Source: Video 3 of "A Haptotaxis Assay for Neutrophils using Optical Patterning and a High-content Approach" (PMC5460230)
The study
The authors place primary human blood neutrophils in a 2 mm well punched in an agarose layer on a glass-bottom dish, and film cells in the thin space between agarose and glass. They compare a formyl peptide (a chemoattractant) diffusing in solution from a side well with the same kind of peptide bound to the BSA-coated glass in a laser-written gradient.

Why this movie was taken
It is a close-up check of cell shape and condition in the assay. It is bright field, with no fluorescent marker shown. Three panels side by side: left, vehicle solution (no chemoattractant); middle, soluble formyl peptide (fMLF); right, surface-bound formyl peptide gradient. The gradient direction and the well edge are not labelled in the frames. Scale bars 20 µm. Each panel has its own clock (hh:mm): left and middle run from 00:00 to 00:24, right from 00:00 to 00:15, so the panels do not play at the same real speed. Playback is 30 frames/s.

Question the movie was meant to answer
What do the neutrophils look like and how do they behave over time in each of the three conditions?

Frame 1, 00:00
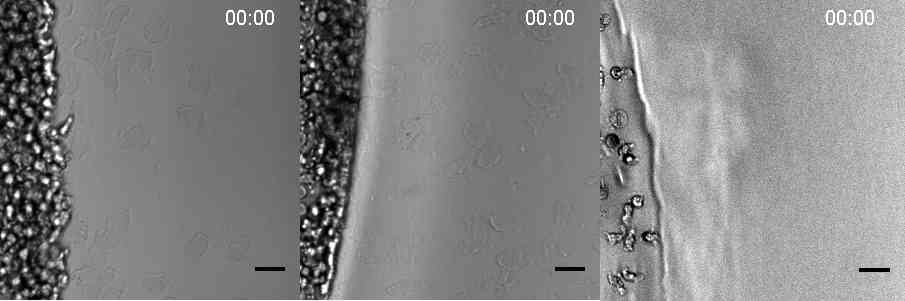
Human neutrophils are fast-crawling blood cells that track bacteria partly by sensing formyl peptides. From other work, the peptide binds FPR1, a Gi-coupled receptor, and signalling through PI3K and Rac drives actin polymerisation into a broad leading lamella, while RhoA and myosin II contract the rear into a uropod. The experiment asks whether this polarity and crawling arise without peptide, with peptide diffusing in solution, or with peptide fixed to the glass, where a cell must read it through its underside.

The cells start in what is presumably the well and must squeeze beneath the agarose. In the vehicle and soluble fMLF panels, neutrophils are packed and refractile in the well, while others already lie under the gel as faint, broad outlines, flattened so thin that they barely bend light. Cells are there even without chemoattractant, so entry alone does not prove chemotaxis; the clock probably starts after migration began.

In the surface-bound panel, the well holds sparse cells, some round, others irregular and touching neighbours. One has reached the agarose edge, but no cell is discernible beyond it. With fewer cells, and perhaps an earlier stage, this panel cannot be compared by number. A single frame cannot show movement or direction.

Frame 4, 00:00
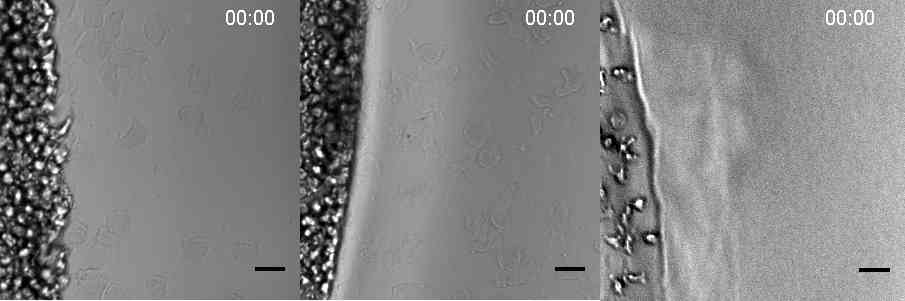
The neutrophils are alive and actively remodelling in all three conditions, since cells change outline within less than a minute (the clocks still read 00:00). In the surface-bound panel, one slender cell in the well broadens and becomes forked, and its neighbours extend and reshape short projections, while a nearby round cell keeps its form. Such uneven change between neighbours argues against drift. It fits fast actin assembly at protrusions with myosin-driven retraction elsewhere, though neither is labelled. These cells reshape with little net travel, and the one at the agarose edge has not visibly entered. Bound peptide may be stimulating them, but contact with the glass alone could do the same.

Under the agarose, the thin cells shift and change outline in both vehicle and soluble fMLF, so basal motility needs no added peptide. Some fMLF cells look angular or crescent-shaped, suggesting polarised lamellae, but the interval is too short to judge directed migration.

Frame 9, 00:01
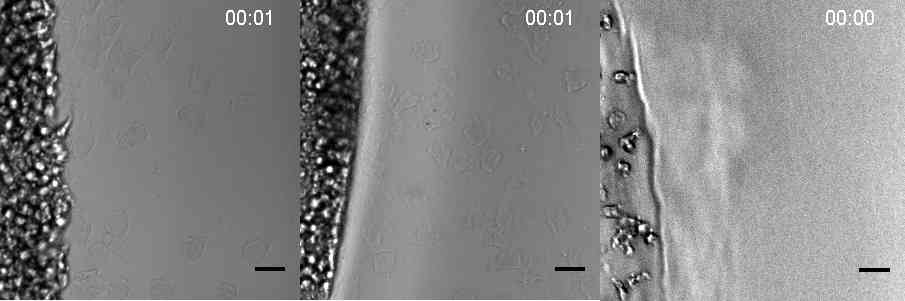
Neutrophils on the surface-bound peptide are regrouping, partly by reshaping and partly, it seems, by being carried. While that panel's clock still reads 00:00, a compact cell in the lower well shifts about 15 µm toward its neighbours in under half a minute and joins a loose cluster near the agarose edge. Most of that shift takes about 15 seconds, faster than crawling neutrophils usually manage, and no leading front precedes it. A round cell above also slides nearly 10 µm without changing shape, while the large flat round cell beside it hardly moves, so local flow or tugging by neighbours may act on loosely attached cells. The branched group next to it draws into a more compact form with one short projection, which fits actin-driven protrusion and myosin-driven retraction. No cell is discernible beneath the agarose.

Under the gel with soluble fMLF, a cell carrying two dark specks can be followed: it moves about 15 µm away from the well in 40 seconds, an active crawl. Vehicle cells reshape close to where they were.

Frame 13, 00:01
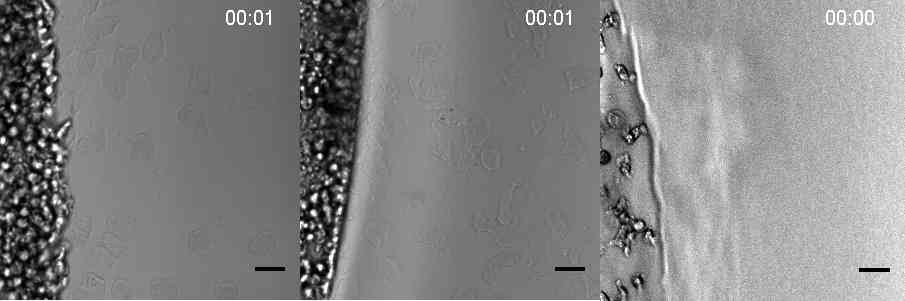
Neutrophils on the surface-bound peptide now show polarised protrusion. Just below the flat round cell, a compact cell with a short projection extends it to the agarose edge, then its body thins and lengthens behind it. This front-first order fits actin pushing a leading process forward before the rear follows, though the rear has barely advanced, and a second cell lying against it cannot be excluded. The process stops at the edge with nothing visible beyond, perhaps because the cell must still wedge under the gel.

The cluster below proves loose: its cells stretch into a branched chain, and the one nearest the edge elongates along it rather than crossing. These differing directions do not yet show haptotaxis. Two round neighbours hardly change, so responsiveness varies from cell to cell.

Under the gel, the speck-bearing fMLF cell keeps going straight away from the well, another 10 µm in about half a minute, so this cell at least is polarised and persistent. Other fMLF cells form broad, curved outlines that suggest spread lamellae. Vehicle cells reshape but shift less; neither group as a whole shows a clear common direction.

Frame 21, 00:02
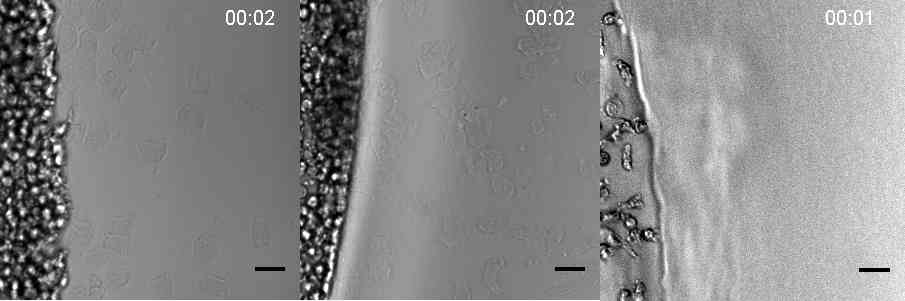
Neutrophils on the surface-bound peptide now follow protrusion with rear retraction. The cell reaching the agarose edge gathers its trailing body up to the front and becomes compact there, probably through myosin II contraction. It stalls rather than entering. A branched extension then runs back into the well from it, which could be a reversed protrusion or a neighbour joining it, as the boundary between cells is unclear.

The chain below loosens as its cells act separately. Its uppermost cell swings out and becomes wedge-shaped, with a broad front facing the edge and a narrow rear toward its neighbours, fitting a Rac-driven lamella ahead of a uropod. The cell nearest the edge rounds up instead, while another above lengthens parallel to the edge, so orientation is still mixed and haptotaxis unproven.

Under the gel, the speck-bearing fMLF cell advances about another 15 µm away from the well in a minute, on nearly the same heading. Its neighbours rearrange more than vehicle cells, most of which reshape close to where they were.

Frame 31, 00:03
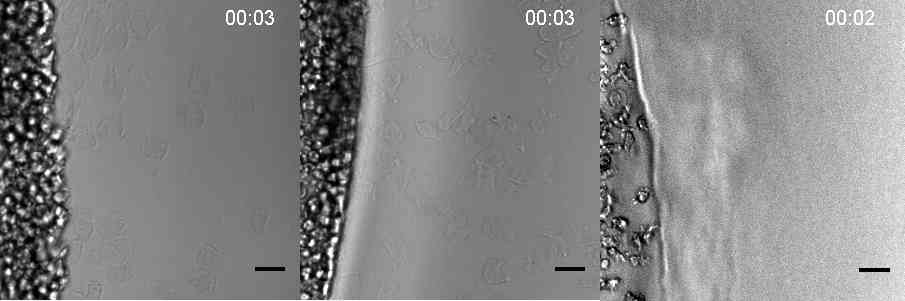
Neutrophils on the surface-bound peptide now push flattened fronts across the agarose edge for the first time. The compact cell stalled at the edge keeps its body in the well while a thin, grainy patch about 10 µm across spreads just beyond the boundary from it. This fits a lamella that slips into the gap while the stiffer body stays behind. At the upper end of the edge another cell reaches the boundary and comes to lie across it. Neither has passed under the gel, so this is probing rather than entry.

The wedge-shaped cell leaves the chain, first pulls in to a compact form with hardly any travel, then stretches obliquely toward the edge and draws its narrow rear up behind it, gaining less than a cell length. The cell lying parallel to the edge joins the group there, trailing a thin tail. Contact or an attractant such as LTB4 could guide it.

Under agarose, the speck-bearing fMLF cell crawls about 20 µm further from the well in just over a minute, and other fMLF cells become angular and drawn-out. Vehicle cells mostly reshape in place.

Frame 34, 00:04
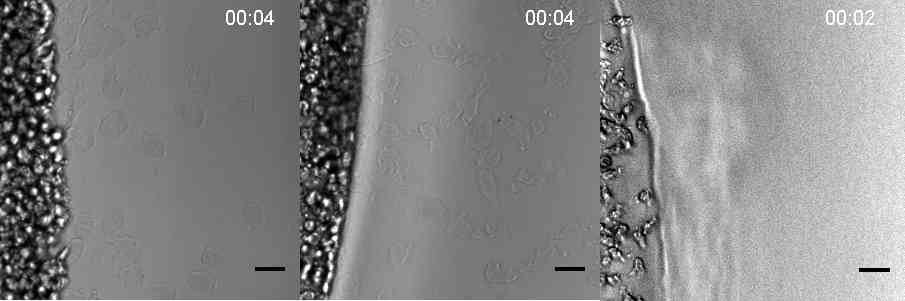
Neutrophils on the surface-bound peptide pull back from the agarose as readily as they probe it, and they leave contacts as readily as they form them. The grainy patch that the stalled cell had spread beyond the edge fades while its body stays compact in the well, fitting retraction of a front that could not draw the cell in. At the upper end of the edge, the other cell stays stretched across the boundary, so one neutrophil remains half under the gel. Lower down, a cell appears to pull out of its group and sits clear of it, compact again, which shows that contact does not hold cells firmly. Another keeps a projection extended to the edge without going further.

Under the gel, fMLF cells rearrange into long, angular outlines, some end to end, probably reflecting sustained polarity, while the speck-bearing cell slows to only about 4 µm. Several vehicle cells look rounder and smoother and stay near their earlier positions, suggesting that they spread without maintaining a dominant front. This fits peptide-enhanced motility.

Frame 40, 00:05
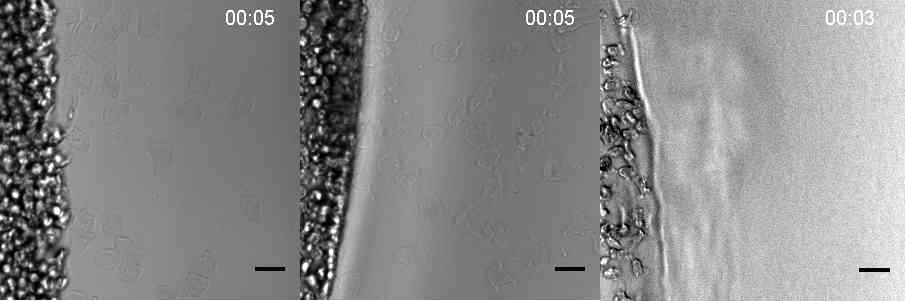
Neutrophils on the surface-bound peptide keep protruding with little net travel, and the first probe beneath the agarose has gone. The cell that made it now only flattens and lengthens in the well as neighbours crowd in. The upper cell still lies across the boundary and flattens along it, with thin processes on the gel side, so wedging can start without the body following. In the well, the wedge-shaped cell lengthens parallel to the edge, and the cell that left the lower group lengthens in place beside a thin process that could be its own rear or a neighbour's. The group beside them stretches into a chain, and its edge cell thins along the boundary, probably by spreading.

Under agarose with fMLF, the speck-bearing cell speeds up again, moving obliquely outward about 16 µm in 50 seconds. It is now roughly 75 µm further from the well than at the start five minutes ago, on an almost straight path. The specks are probably granules or carried debris. This persistence fits chemotaxis, though the gradient is unlabelled and it is one cell. Vehicle cells mostly reshape near their previous places.

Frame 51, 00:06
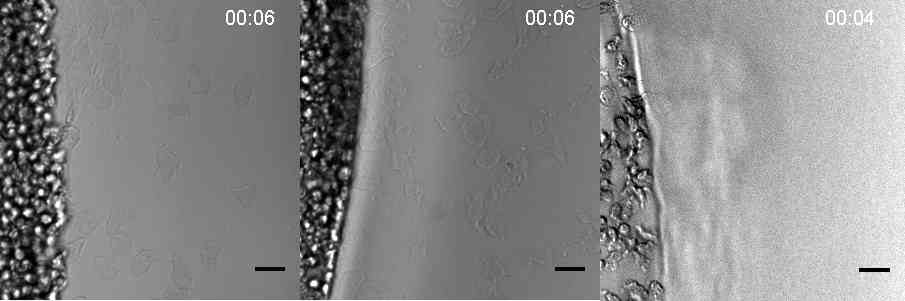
Under soluble fMLF, a neutrophil on a long outward run can redirect its front. The speck-bearing cell barely advances at first, then a long process extends from the specks, lengthwise along the well and slightly toward it. The specks follow, ending about 20 µm along the well and less than 10 µm nearer to it. Front first and cargo after fits a new actin-driven leading edge with a contracting rear, and suggests that the specks ride in or on the trailing body. The detour is small beside the 75 µm already covered, so it shows that the heading is not fixed without cancelling the outward run. Vehicle cells mostly reshape within about a cell length.

On surface-bound peptide, the upper cell rounds up where it lies across the boundary, still with faint thin material on the gel side. Elsewhere a thin process from the lower group lies along the edge, swings outward to meet it, then shortens. Above, one cell lengthens obliquely before merging into a branched contact with neighbours, while the dense upper group loosens. As the interval ends, a very faint thin outline reaches beyond the edge from that group, perhaps another lamella.

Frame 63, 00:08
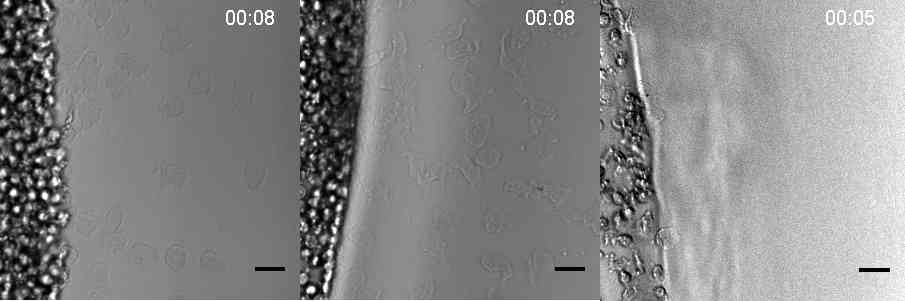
On surface-bound peptide, a neutrophil now crosses beneath the agarose. From the dense upper group, thin outlines spread under the gel first. A dark inclusion then slips across the boundary behind them and stays just outside, about 5 µm from the edge, while pale lobes bulge around it. Thin front first and contents after fits an actin-driven lamella opening the gap for the stiffer body. Lower down, a process reaches the edge and a second pale, rounded outline bulges across it. These cells are invading the confined space, which does not by itself show gradient reading.

Further up the well, the branched group reorganises: cells elongate, several pointing inward, then shorten into a ring around a clear patch. Such convergence could reflect local signalling such as LTB4, or simply contacts around bare glass or a thinly spread cell.

Under soluble fMLF, the speck-bearing cell nearly stalls, spreads a broad outline obliquely ahead, then the specks surge after it, ending about 25 µm further along the well and away from it. The cell has thus resumed its outward course after a detour, by front-first, stop-and-go travel. Most vehicle cells stay rounded, and one at the well edge lengthens along it, then shortens.

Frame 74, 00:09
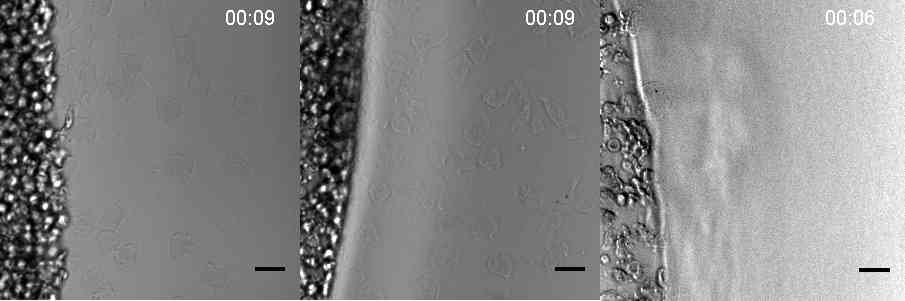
On surface-bound peptide, one of the two probes beneath the agarose now becomes a real entry while the other fails. The upper cell stays flattened outside the well: its pale outlines merge into one broad, rounded sheet about 20 µm across, and its dark inclusion creeps another 5 µm outward, to about 10 µm from the edge. Such spreading before travel fits a lamella taking hold while the rear is still attached at the boundary. The lower bulge shrinks back to the edge. In the well, the ring opens, its cells briefly line the agarose, then pack into a denser mass whose upper end shifts down the well. A round cell beside it shifts the same way without changing shape, so passive carriage or local flow may contribute.

Under soluble fMLF, the speck-bearing cell creeps away from the well, then nearly stalls while its front forks. The branch pointing obliquely upward lengthens, the other fades, and the specks advance again, ending 15-20 µm from their start. In neutrophil-like cells, competing fronts are resolved by keeping one and retracting the rest (PMC10150694). Nearby cells become long and slender, and one then broadens into an oval. Vehicle cells mostly stay rounded, though the one at the well edge lengthens again.

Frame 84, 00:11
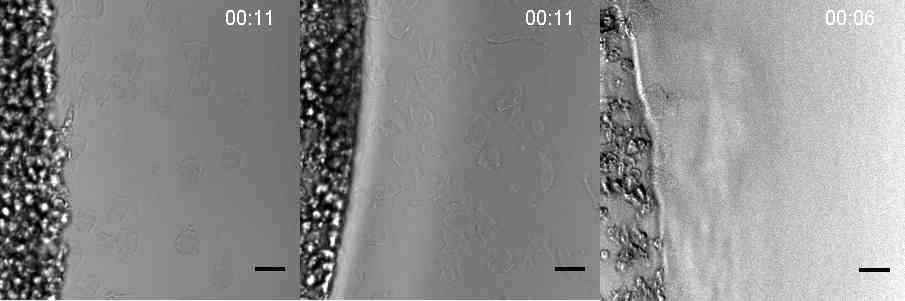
Neutrophils under soluble fMLF can broaden into wide, crescent-like sheets and crawl with little sideways turning. The speck-bearing cell spreads until its smooth margin facing the well is about 30 µm long, then moves away from the well and partly out of view, its specks advancing 20-25 µm near that trailing margin. The upward branch did not set its final course. Over eleven minutes it has gone about 130 µm outward with one detour, which fits chemotaxis better than wandering, though it is one cell and the source is unlabelled. A neighbour first barely moves, then draws out into a slender crescent and travels about 20 µm obliquely upward and outward. Most vehicle cells remain near their places.

On surface-bound peptide, the neutrophil beneath the agarose advances its dark inclusion about 7 µm, to nearly 20 µm from the edge, with its broad sheet still joined to the well. Smaller flat outlines come and go along the boundary below it, and a flattened cell spreads outside the upper end of the edge. In the well, the dense mass loosens and one cell sends a long process along the edge toward the lower group, by contact guidance or neighbour signalling.

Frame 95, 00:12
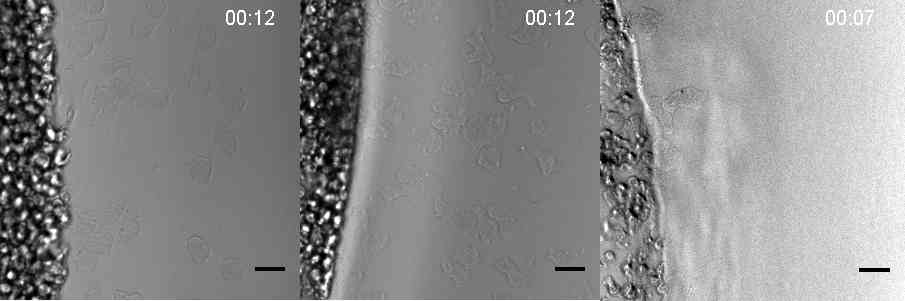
On surface-bound peptide, the leading neutrophil pulls its body free beneath the agarose. Its front first pushes outward as a rounded lobe ahead of the dark inclusion, with the rear still linked to the well edge; the front then broadens and the rear narrows and draws in. It ends as a flattened, grainy cell about 25 µm long and nearly clear of the edge, its inclusion advancing about 10 µm in roughly a minute. This fits an actin-driven lamella taking hold in the gap and myosin-driven contraction pulling the body through. Behind and below it, fresh pale sheets spread across the boundary, and a second flattened cell straddles it higher up. Outward movement does not by itself show haptotaxis: in the companion haptotaxis movie the gradients run along the well edge, and in another companion cells also enter on uniform peptide. If the same layout applies here, bound peptide or mere contact could stimulate entry without a gradient being read.

Under soluble fMLF, the broad crescent leaves view, while its slender neighbour shortens into a wedge with little travel, showing that polarised crawling can pause. Most vehicle cells reshape locally.

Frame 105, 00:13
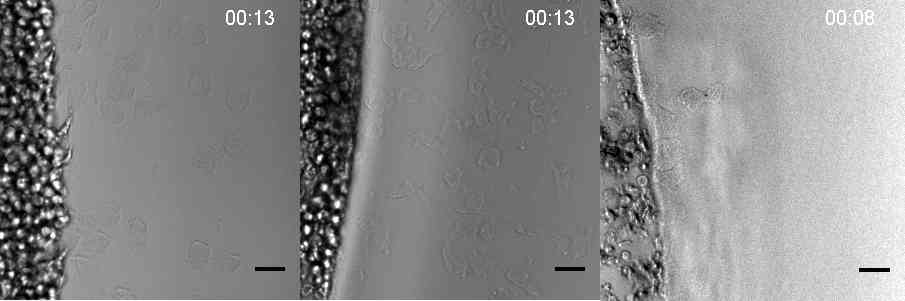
On surface-bound peptide, the leading neutrophil crawls on after clearing the edge, and others start to follow. Its body first rounds into a grainy cap clear of the boundary, then a narrow process grows almost straight away from the well and the dark inclusion follows into its base, gaining about 15 µm in roughly a minute. The rounded rear still lags, giving a waisted shape. This fits an actin-driven front pulling ahead before myosin squeezes the stiffer body after it. Behind it, a broad pale sheet stretches obliquely from the edge toward its rear, and two more flattened outlines spread beyond the boundary lower down, so a gap once opened, a signal from the leader or simple crowding may help followers in. The cell straddling the boundary higher up makes no clear progress, and in the well a round cell holds its form while neighbours keep reshaping.

Under soluble fMLF, the paused wedge-shaped cell extends obliquely outward, pulls back, then draws out again along the well, a net shift of only 10-15 µm, as if testing directions. Vehicle cells mostly reshape locally, though those at the well edge sprout pointed processes.

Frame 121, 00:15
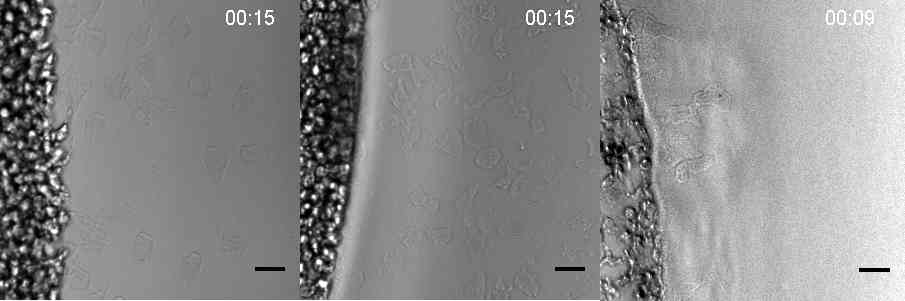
On surface-bound peptide, entry beneath the agarose grows into a small wave. Below the leading cell, the flattened outlines that had crossed the edge round out and move clear of it; the lower one then draws out into a curved cell roughly 25 µm long. Higher up, the cell that had been stuck astride the edge lengthens outward late in the interval. Meanwhile the leader's dark inclusion advances only about 10 µm, with pale cell material stretched back toward the well, either its own slow rear or a cell following behind. Entries so close in space and time could reflect a loosened gap, crowding or a relay by LTB4, which migrating neutrophils release (PMC8262914). Outward movement into cell-free space is no test of haptotaxis without knowing the gradient axis. In the well, two round cells at the edge stay largely inert for most of the interval while neighbours reshape.

Under the gel, fMLF cells keep rearranging without a clear common direction. Several vehicle cells are now angular or wedge-shaped, so basal polarity occurs without peptide.

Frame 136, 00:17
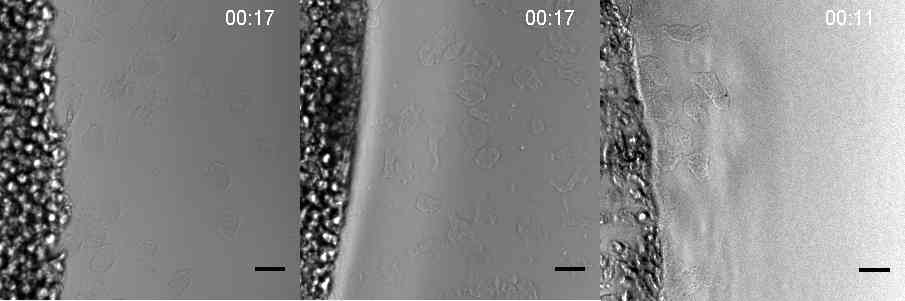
On surface-bound peptide, entry beneath the agarose continues while the leading neutrophil slows, so cells accumulate just outside the well. The uppermost cell, long astride the edge, stays stretched outward for much of the interval, then frees its rear and ends clear of the boundary, fitting an anchored front followed by late myosin-driven release. The curved cell lower down first lengthens outward, then draws its rear up about 10 µm and broadens while its front gains nothing. The leader's dark inclusion advances only about 5 µm and comes to lie at its outer margin, as the cell widens along the well rather than away from it. Fresh pale outlines fill the space behind them. Repeated entry shows continuing recruitment from the well; the leader's slowing could reflect tight confinement, strong adhesion or the absence of an outward cue.

Under soluble fMLF, one cell forms a broad crescent and glides about 15-20 µm away from the well, while a small rounded neighbour barely moves, so responsiveness differs between cells. Vehicle cells become more oval, and pointed processes at their well edge largely shorten, suggesting that their polarity is transient.

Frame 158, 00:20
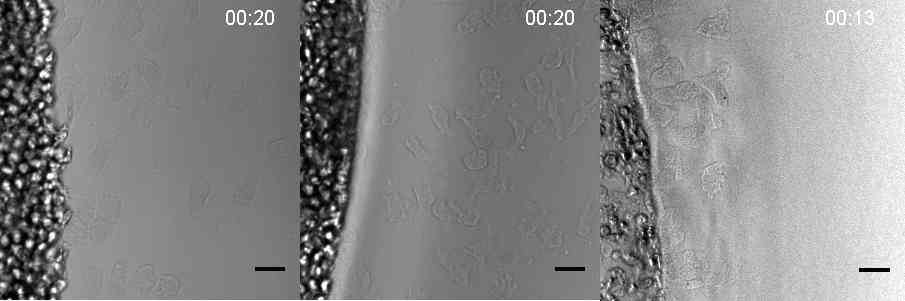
On surface-bound peptide, neutrophils pause and restart independently under the agarose, so there is no general brake on them. The uppermost cell, once its rear is free, travels steadily outward by about 15-20 µm and shortens into a wedge. The curved lower cell steps about 10 µm outward early, then stays compact with little further outward gain. The leader's dark inclusion does not advance, while its front flares sideways along the well and pale material, its own rear or a follower, reaches back toward the edge. It probably still assembles actin at its front but cannot release or pull its body forward, or no longer has an outward heading. More flattened outlines now show under the gel further down the edge, so entry is not confined to one loosened spot. Recruitment from the well is broad; whether the bound gradient, the peptide itself or neighbours drive it cannot be told here.

Under soluble fMLF, cells become slender and point in mixed directions, while one rounded, grainy cell has kept its place for many minutes. One vehicle cell apparently drifts 15-20 µm obliquely toward the well, and pointed processes reappear at the vehicle well edge, so basal polarity recurs.

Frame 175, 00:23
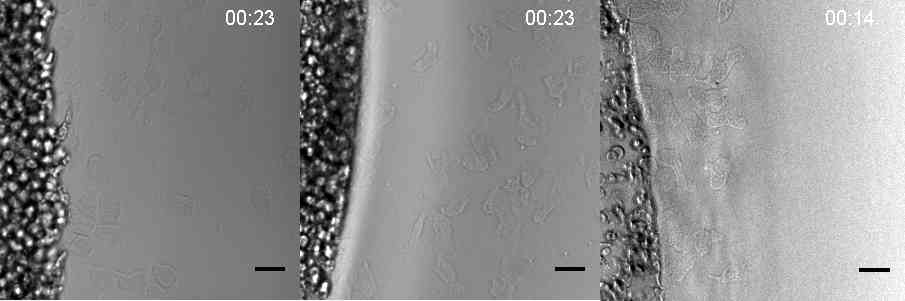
On surface-bound peptide, the leading neutrophil stops going outward and turns along the well. Its dark inclusion first stays put, then moves about 9 µm up along the edge and a few micrometres back toward the well, while a forked front spreads ahead of it in the same upward, outward direction. The uppermost cell also turns and slides along the edge, out of view. So cells under the gel can swing onto the axis parallel to the well, the axis of the gradient in the companion haptotaxis movie, but two cells with no labelled gradient do not show haptotaxis. Lobed outlines crowd the space behind, and the lower cell gains little ground.

Neutrophils under soluble fMLF meet, spread and part again. Nearer the well, several flatten into broad, overlapping sheets, then come apart late as slender or compact cells pointing different ways. Above them, the rounded, grainy cell stays in place while a slender neighbour curves around it, and another crawls about 15 µm away from the well. This fits switching between spread and polarised states, with contacts perhaps redirecting fronts. Vehicle cells near the well become more angular, again showing basal remodelling.

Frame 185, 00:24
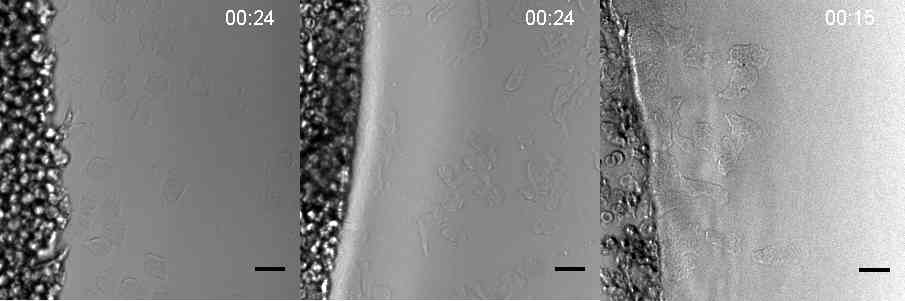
Neutrophils on the surface-bound peptide advance again as the clip ends, but part of the gain falls in a gap: every cell in that panel jumps at once just after the interval starts, so some minutes or seconds are missing. In the continuous stretch that follows, the leading cell's dark inclusion, after its detour along the well, moves about 15 µm, mostly outward, and ends some 70 µm from the edge behind a broad front. Lower down, a pale cell far from the well stretches outward, then draws in its trailing material, ending grainy, oval and about 30 µm long, its front roughly 90 µm out. This fits an actin-driven front with later myosin-driven rear retraction. A neighbour still spans from the edge to a distant front, and the paired round cells in the well stay inert. Outward recruitment is consistent, yet it also occurs on uniform peptide in a companion movie, so it needs no gradient.

Under soluble fMLF, one cell glides about 30 µm along the well and grouped cells loosen into ovals and slender forms, while the rounded grainy cell still holds its place. Vehicle cells near the well become more oval with little net travel, confirming weaker basal motility.

